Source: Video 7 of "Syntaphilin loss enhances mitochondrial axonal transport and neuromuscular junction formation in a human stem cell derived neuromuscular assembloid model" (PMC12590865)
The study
The authors make motor neurons, spinal cord organoids and nerve-muscle assembloids from human embryonic stem cells (line RC17). They knock out syntaphilin, a protein known to anchor mitochondria in axons, and study mitochondrial transport, axons and neuromuscular junctions.

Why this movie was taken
It is the wild-type (unedited RC17) example, paired with a separate movie of syntaphilin-knockout neurons. The motor neurons were dissociated from spheroids, grown as a flat 2D culture and transduced at low dose with a lentivirus carrying mito-dsRed2, a red fluorescent protein sent to mitochondria. Bright spots and rods, shown here in greyscale, are labelled mitochondria. The single panel is a long, thin strip, apparently one axon segment. Widefield fluorescence at 37 °C; the methods give one frame every 3 s for 5 min, which fits the 101 frames. The authors count a mitochondrion as motile above 0.1 µm/s. There is no scale bar or clock. Not stated: which end faces the cell body, and whether the culture is one or three weeks old.

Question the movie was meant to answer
In a wild-type human motor neuron axon, which mitochondria move and which stay in place, and how do they move?

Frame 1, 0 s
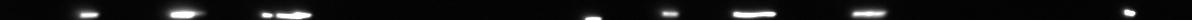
A human motor neuron axon has to keep ATP supply and calcium buffering going far from the cell body, and it does this by distributing discrete mitochondria along its length. From other work, kinesin-1 carries them outward and dynein carries them back along axonal microtubules, both through Miro–TRAK adaptors, while syntaphilin docks many of them to the microtubules so that they serve one site. This wild-type axon has syntaphilin available, so it gives the baseline balance of parked and travelling organelles against which the knockout will be compared.

At the start, mito-dsRed2 marks about nine separate mitochondria, with no continuous network. Several are rods lying along the axon, others are short or nearly round, and one small mitochondrion sits almost end to end with a longer one, too close to say whether they are joined. The close-up shows the smooth, rounded end of one rod. Spacing is uneven, with two long stretches holding no visible mitochondria, which probably serve as open track for any that travel. The dark stretches are still axon, because only the mitochondrial matrix is labelled. One frame cannot show which mitochondria are anchored, and since the cell body's direction is unknown, later movement cannot be called anterograde or retrograde.

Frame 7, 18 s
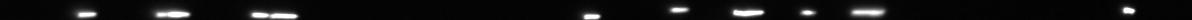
The axon is moving mitochondria both ways past a mostly parked population, which fits motors of both polarities working on shared track. A dim mitochondrion, overlapping a brighter one at the start, runs past it and the endmost rod in about 9 s, slips back slightly, then leaves the segment or focus. The small mitochondrion from the close pair detaches and heads the same way more slowly. It meets the next mitochondrion and apparently passes it, pausing just beyond, so the parked organelle did not block the track. The longer partner it left looks compact at 15 s and lies as two mitochondria end to end by 18 s, so it was probably two overlapping organelles, although division cannot be excluded.

Farther along, a long mitochondrion narrows near one end at about 12 s, then a small piece departs in the opposite direction, leaving a rod about a quarter shorter. This could be fission, or release of an overlapping neighbour; widefield cannot separate them. A nearby short mitochondrion shifts only at the end, suggesting intermittent motor engagement. Several others barely move, consistent with docking, though syntaphilin itself is not visible.

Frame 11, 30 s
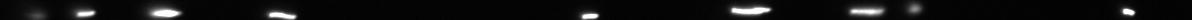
The axon keeps running traffic in both directions, and each traveller passes through a parked mitochondrion's position without carrying it along. The small mitochondrion paused beyond its neighbour sets off again, reaches the endmost rod by 24 s, merges with its signal at 27 s and apparently emerges on the far side, blurred, probably below or above focus. Two short mitochondria farther along run the opposite way: one appears to clear a stationary rod and re-emerge blurred, while the other reaches a second rod and by 30 s protrudes from its far end. Such overlap favours passing on adjacent microtubules over stable fusion, though brief contact remains possible.

The member of the end-to-end pair nearer the endmost rod creeps, then jumps onto the next mitochondrion. Its partner slides the same way, then returns almost to its starting place, and the mitochondrion it meets also shifts slightly. Parked organelles can therefore give a little, perhaps through elastic tethering or competing motors. The other rods hold still.

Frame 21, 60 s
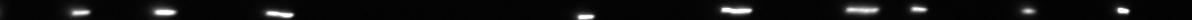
The axon resolves three overlaps into separate organelles, confirming that most close contacts here were passages, not lasting fusions. The mitochondrion that had jumped onto its neighbour is clear of it by 33 s, merges with the endmost rod's signal at 39 s, emerges blurred at 42 s and leaves the segment by about 51 s. The traveller protruding from the long rod detaches the opposite way by 33 s, crosses the next rod at 39–42 s and clears it by 48 s. The rods left behind keep roughly their former lengths and places.

That traveller and the one ahead of it then slow sharply. The trailing one nearly halts at 51–54 s and inches on, while the leader stands still at 48–54 s, slips back at 57 s and moves forward again by 60 s. Motors probably disengage, compete or meet a local brake; syntaphilin capture is possible but not shown.

The long rod creeps opposite to the departed traveller, farther than the slight shift shared by its neighbours. Its leading end kinks, then straightens, suggesting a pull on that end while the rest is held. The other rods remain essentially parked.

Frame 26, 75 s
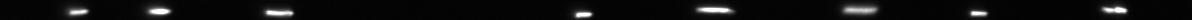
The axon puts both stalled travellers back on the move, so their halt was a pause rather than lasting docking, which weakens syntaphilin capture as its cause. They restart separately: the trailing one runs from about 63 to 69 s, slows, then advances again, while the leader creeps, sharpens as it returns to focus, and lunges after 69 s. This staggered timing argues for each organelle's own motors engaging and releasing, rather than one axon-wide signal. By 75 s the leader abuts or overlaps a parked short mitochondrion, and passage, docking or fusion cannot yet be told apart.

The long rod continues the opposite way in steps, moving until about 66 s, nearly stopping, then jumping by 75 s. It looks straighter and longer, with faint tapered ends. Motors may be stretching it against residual tethering or drag, though movement during the exposure could also lengthen it. This rod is therefore no longer part of the parked group, while most others shift only slightly together.

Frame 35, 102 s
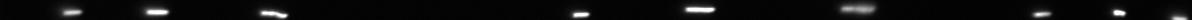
The axon resolves the overlap left open at 75 s as a passage. The leading traveller merges with the parked short mitochondrion at 78 s and is clear on its far side by 84 s, blurred by focus. It slows toward the edge of the segment and is not visible at 96 s. An organelle seen there at 102 s could be the same one returning or a newcomer. The parked mitochondrion stays in place, so it neither blocks nor visibly captures the traveller. The trailing mitochondrion runs the same way until about 90 s, then nearly stops well short of that site, so its pause needs no contact with another labelled organelle.

The long rod is shorter and blunt-ended by 78 s, so its stretched look at 75 s was probably motion during exposure or brief elastic strain. It still creeps the opposite way, slipping back at 96–99 s before jumping on by 102 s, perhaps from opposing motors or tether recoil. The endmost rod also creeps that way, slightly more than the small shift shared by most parked organelles.

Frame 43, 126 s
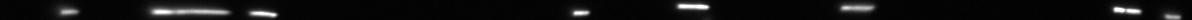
The axon now carries a large mitochondrion along the same route as the short travellers, so long organelles here are not inherently immobile. A long newcomer enters beside the endmost rod by 105 s, overlaps it at 111-114 s and is clear at 117 s. It then crosses the next rod at about 123 s and extends well beyond it by 126 s, though its rear still touches it. Its fairly even advance suggests sustained motor engagement. The endmost rod brightens during overlap and stays put, favouring passage over lasting fusion; its later dimming could be focus.

The trailing traveller resumes by 105 s, reaches the parked short mitochondrion at 111 s and apparently stops just past it. An organelle from the segment's edge approaches, meets this pair at 117 s and is back near the edge by 123 s, probably a motor-driven reversal, although the two could have exchanged places.

The kinked rod ahead of the newcomer shifts toward it and straightens by 126 s, perhaps a tug or tether recoil. Most other rods hold position.

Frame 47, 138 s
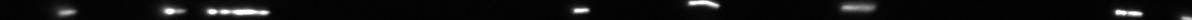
The axon brakes its large mitochondrion: it frees itself from the rod behind by 129 s, then slows sharply before touching the kinked rod ahead. The kinked rod moves away at 132 s, reverses, and overlaps it by 138 s, bringing the two together from opposite sides. That back-and-forth fits opposing motors or an elastic tether. The brighter shared stretch suggests overlapping matrix signal; passage or fusion remains unresolved.

While slowing, the newcomer shortens and becomes beaded, its rear rounding into bright swellings joined by dimmer necks. The rear probably catches up with a stalled front, redistributing membrane and matrix; focus contributes too. Necks could precede fission, but no piece separates. The rod it left creeps slightly after it.

Farther along, the long rod that had been creeping the other way jumps back at 135 s and bends at one end by 138 s. The paired short mitochondria overlap more at 132 s, then spread again, so they remain separate, while their former visitor reaches the segment's edge. Other rods stay parked.

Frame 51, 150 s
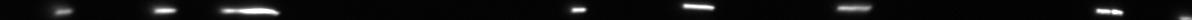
The axon sends the trailing short traveller back the way it came, straight through the parked short mitochondrion. The two overlap at 141 s and are distinct again by 144 s in reversed order, each with about its former length, which favours passage over fusion or an exchange of content. The traveller then stalls on the far side and slips back into contact by 150 s. Its earlier stop there was therefore not lasting docking; opposing motors probably gained control and then disengaged.

The large newcomer's rear swelling, holding just over a quarter of its mito-dsRed2 signal, draws apart from the rest. At 144 s the gap between them is almost dark, no brighter than the blur around the swelling's free side, so no matrix bridge can be detected. By 150 s it has closed up again into a tapered tail. A rear piece may therefore have divided off and then rejoined or overlapped the rods ahead, though a bridge too thin to see is not excluded. The front of the joint signal advances slightly, and passage or fusion with the kinked rod is still open.

The rod behind the newcomer now steps away from it after 144 s, and its bright end evens out. The long creeping rod straightens and jumps back in its former direction at 147 s. Most other mitochondria share only a small shift.

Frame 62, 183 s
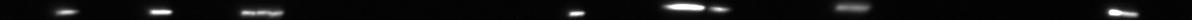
The axon pulls the joint signal apart into two rods by 156 s, and their contents no longer match those of the partners that met. Allowing for bleaching, the departing rod carries roughly 30% less total mito-dsRed2 signal than the newcomer brought, while the rod left behind carries about a third more than the kinked rod had, close to the amount in the rear swelling. The newcomer probably went on without its rear piece, which fused with or still overlies the kinked rod; brief fusion and unequal division is the alternative. In fly axons, moving and stationary mitochondria regularly fuse and divide in this way (PMC4705540). The rod left behind then stretches into a longer, thin, beaded form, recoiling once at 174 s. The departing rod clears a parked short mitochondrion by 177 s and overlaps the long rod by 183 s.

The reversed short traveller leaps away by 153 s, hovers until 159 s, then races to the next rod and crosses it around 171 s. It pauses beyond it at 174–180 s before nearing the long rod by 183 s, heading against the newcomer.

The long rod drifts one way until 168 s, then steps back by 177 s. An organelle enters from the segment's edge and touches the parked short mitochondrion at 183 s. Most other mitochondria stay put.

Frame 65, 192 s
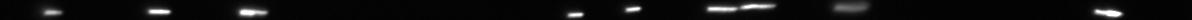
The axon completes a head-on crossing of three mitochondria. The reversed short traveller merges with the newcomer–long rod pair at 186 s, emerges beyond them by 189 s and keeps its direction to 192 s, separate and still short, so passage is favoured over stable fusion.

The two rods shift the opposite way and lie almost end to end by 192 s, with neither left at the overlap site. The newcomer probably leads, but they could have exchanged roles. The long rod may have been tugged or engaged its own motors, so whatever held it was not permanent. The trailing rod shows a narrow neck at 189 s but looks continuous again by 192 s, so there is no clear fission.

The beaded rod recoils by 186 s, partly re-extends and shortens again while one end stays put, suggesting one anchored end and intermittent pull on the other. The endmost rod jitters outward. Near the opposite edge, the visiting organelle appears to pass through the parked short mitochondrion by 192 s, although their signals still overlap.

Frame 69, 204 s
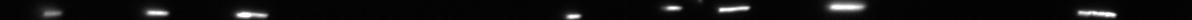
The axon sends the leading rod, probably the long newcomer, onward while its neighbours fail to follow. It pulls clear of the rod behind, advances modestly until 201 s, then lunges onto the next rod by 204 s, giving a brighter signal barely longer than that rod alone. The combined signal is close to the sum of the two organelles, so overlap is nearly full, but fusion is not excluded. Its faint, tapered leading end just before the lunge fits motors pulling from the front, or motion during the exposure. The rod left behind follows only until 198 s, then slips back slightly, so the two were never lastingly joined.

The short traveller reverses again, accelerates after the rods and reaches the trailing one end to end at 201 s, then springs back by 204 s. Such quick switching fits opposing motors contesting one organelle, with contact perhaps tipping the balance.

Near the far edge, the visitor extends past the parked short mitochondrion by 195 s and then stalls, forming a beaded chain with it; docking is unproven. Other mitochondria stay parked.

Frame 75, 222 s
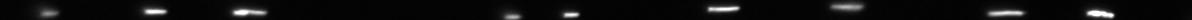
The axon resolves the 204 s overlap as passage or exchange, not lasting fusion. Two similar-length, dimmer rods lie end to end by 207 s and separate by 210 s. The leader, probably the newcomer, slows with a swollen rear and tapered front, then elongates and runs on after 216 s. The rod behind follows briefly, gathers into a compact bright body by 216 s, then re-extends and returns to its old place by 222 s. Its return suggests an elastic tether or opposing motors, and reversible buckling could explain its shape, as could tilting through focus.

The short traveller's rebound at 204 s now looks like the start of a motor-driven reversal. It runs back to a parked short mitochondrion by 210 s, pauses against it until 216 s, then apparently passes it by 219 s and slows again.

Near the far edge, the beaded chain shortens, re-extends and shortens while its outer end barely moves. The visitor probably slides back and forth over its neighbour, weakening the case for firm docking. Most other mitochondria stay parked.

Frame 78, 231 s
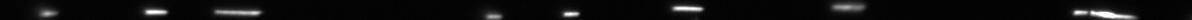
The axon delivers its long newcomer to the far-edge chain and lets it cross. After a fast run the newcomer approaches the chain at 225 s, merges with it at 228 s, and by 231 s a tapered rod extends well beyond the chain's former outer end. A short organelle is now set off by a cleft at the chain's inner end, where the inner half of the visitor had lain. Passage of the newcomer is likeliest, but overlap, role exchange or brief fusion remain possible.

The long rod, nearly still until 225 s, moves the opposite way in two similar steps, straightening without stretching. This fits motors moving the whole organelle after a pause, and again shows that its holding is reversible. The short traveller jumps in that same direction by 225 s, then stalls with a tiny slip back.

The beaded rod now stretches toward the endmost rod, the reverse of its earlier extension: the end that had stayed fixed is pulled out, and the other end gives slightly. A small swelling behind a narrow neck shows at the pulled tip at 228 s and is hard to resolve at 231 s. Pull from a motor at that tip, against compliant holding elsewhere, would explain both. The remaining mitochondria stay parked, including the rod the newcomer left.

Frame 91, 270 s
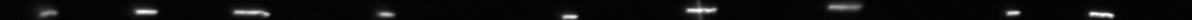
The axon produces two fission candidates. The small swelling at the beaded rod's pulled tip shows again behind a neck at 234–237 s. By 240 s it has moved away as a separate dot and the rod has recoiled the opposite way, staying shorter, as if tension had been released. The rod loses about 8% of its signal, close to what the dot carries, and no free mitochondrion reached that tip beforehand, which favours a daughter pulled off by a motor. An organelle hidden there earlier remains possible. From other work, pulling forces can draw out and sever mitochondrial tails (PMC10998583). A similar dot beyond the next rod at 264 s is probably the same one after crossing it.

Near the far edge, the newcomer has left by 237 s. By 234 s a short mitochondrion has separated from the chain the opposite way, carrying about half the visitor's signal, while the bright parked organelle keeps its place. The visitor arrived looking like one rod, so it probably divided, although two end to end are possible. The freed piece reverses briefly at 249–255 s. The two-lobed body left behind compacts, then re-extends.

The short traveller runs fast from 234 to 240 s, then alternates backward steps (243–246, 255, 267 s) with advances. The long rod returns toward the far edge by 246 s and makes one brief jump away at 255 s; most others remain parked.

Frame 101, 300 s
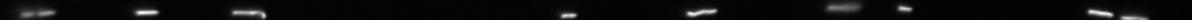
The axon ends the recording with three mitochondria running toward the endmost rod past a parked majority, showing transport and retention together to the last frame. The short traveller stops wavering after 270 s and makes a sustained run: it merges with the hooked rod at 282–285 s, is clear of it by 288 s, touches the next rod at 291 s, clears that one by 294 s, reaches the endmost rod by 297 s and by 300 s protrudes from its outer side. It and the first two rods keep their sizes and total signal, so passage is likelier than fusion or exchange of matrix. The last overlap is unresolved.

Near the far edge, the short mitochondrion that had left the chain edges back toward it until 276 s, reverses, runs fast until 291 s and stalls short of the dim rod, probably as opposing motors switch. A blurred newcomer enters from the segment's edge by 285 s and slows to a stop beside the parked rod at that end.

Most rods barely move, consistent with syntaphilin docking, but only comparison with the knockout can test that. Many stops reversed within seconds, so pausing alone is not docking.

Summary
This axon keeps most mitochondria parked while motors carry a minority past them in both directions. At 0 s mito-dsRed2 marked about nine separate organelles, and roughly six sites stayed occupied to 300 s. Short mitochondria set off within 18 s, and by 60 s several had crossed parked ones and re-emerged. Two travellers nearly halted around 51–54 s and restarted separately. A long mitochondrion entered by 105 s, braked beside another rod by 138 s, went on after 153 s apparently without its rear piece, and reached the far edge by 231 s, although some encounters could have exchanged identities. One short traveller reversed repeatedly and met two rods head-on at 183–189 s. A small piece left a beaded rod by 240 s, and half of a visiting rod left the far-edge chain by 234 s, both possibly by fission. Three mitochondria ran toward the endmost rod late in the recording. From other work, kinesin-1 and dynein drive such runs and syntaphilin helps hold parked organelles; none of these proteins is visible here.

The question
The movie answers this partly. Several short mitochondria and at least one long one travel, while most rods and one isolated short mitochondrion stay near their sites (compare 0, 75, 150, 204 and 300 s), so size alone does not decide mobility. Movement is bidirectional and saltatory: runs (105–126 s, 216–231 s), pauses (51–54 s) and reversals (about 204–210 s). Some organelles fit neither class, notably the long rod that creeps in steps and jumps back (135 s). Without a scale bar the 0.1 µm/s threshold cannot be applied, and anterograde cannot be told from retrograde. The paired knockout example also keeps at least three sites occupied throughout, so being parked here cannot by itself be credited to syntaphilin; one axon of each kind cannot give its share.

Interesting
First, travellers crossed parked mitochondria repeatedly (78–84, 141–144, 285–294 s) and re-emerged with their size, and where measured their signal, nearly unchanged. Separate microtubule tracks could allow this. The long newcomer was the exception: after meeting the kinked rod (138–156 s) it had lost about 30% of its signal and the other rod had gained. I am fairly confident of both; whether the transferred part fused or merely overlay the rod is open, and photoactivating matrix GFP in one mitochondrion would test it.

Second, parked mitochondria drifted together, and those near the endmost rod shifted farther, roughly up to twofold (0 versus 300 s). Stage drift could explain the shared part; the excess could reflect axon stretch or slow creep. Confidence is low to moderate. Substrate beads plus a microtubule-bound marker would separate these.

Third, some held rods stretched, bent and recoiled (the beaded rod, 174–192 s), and that rod probably shed a tip at 237–240 s, losing about as much signal as the departing dot carried. Anchors may be compliant, with motor pull reshaping mitochondria and aiding division, as pulling forces do in other cells (PMC10998583). I am moderately sure of the shape change and the shed tip, less of tethering. Faster super-resolution imaging with a Drp1 marker, and the same measurements in the knockout, would test this.

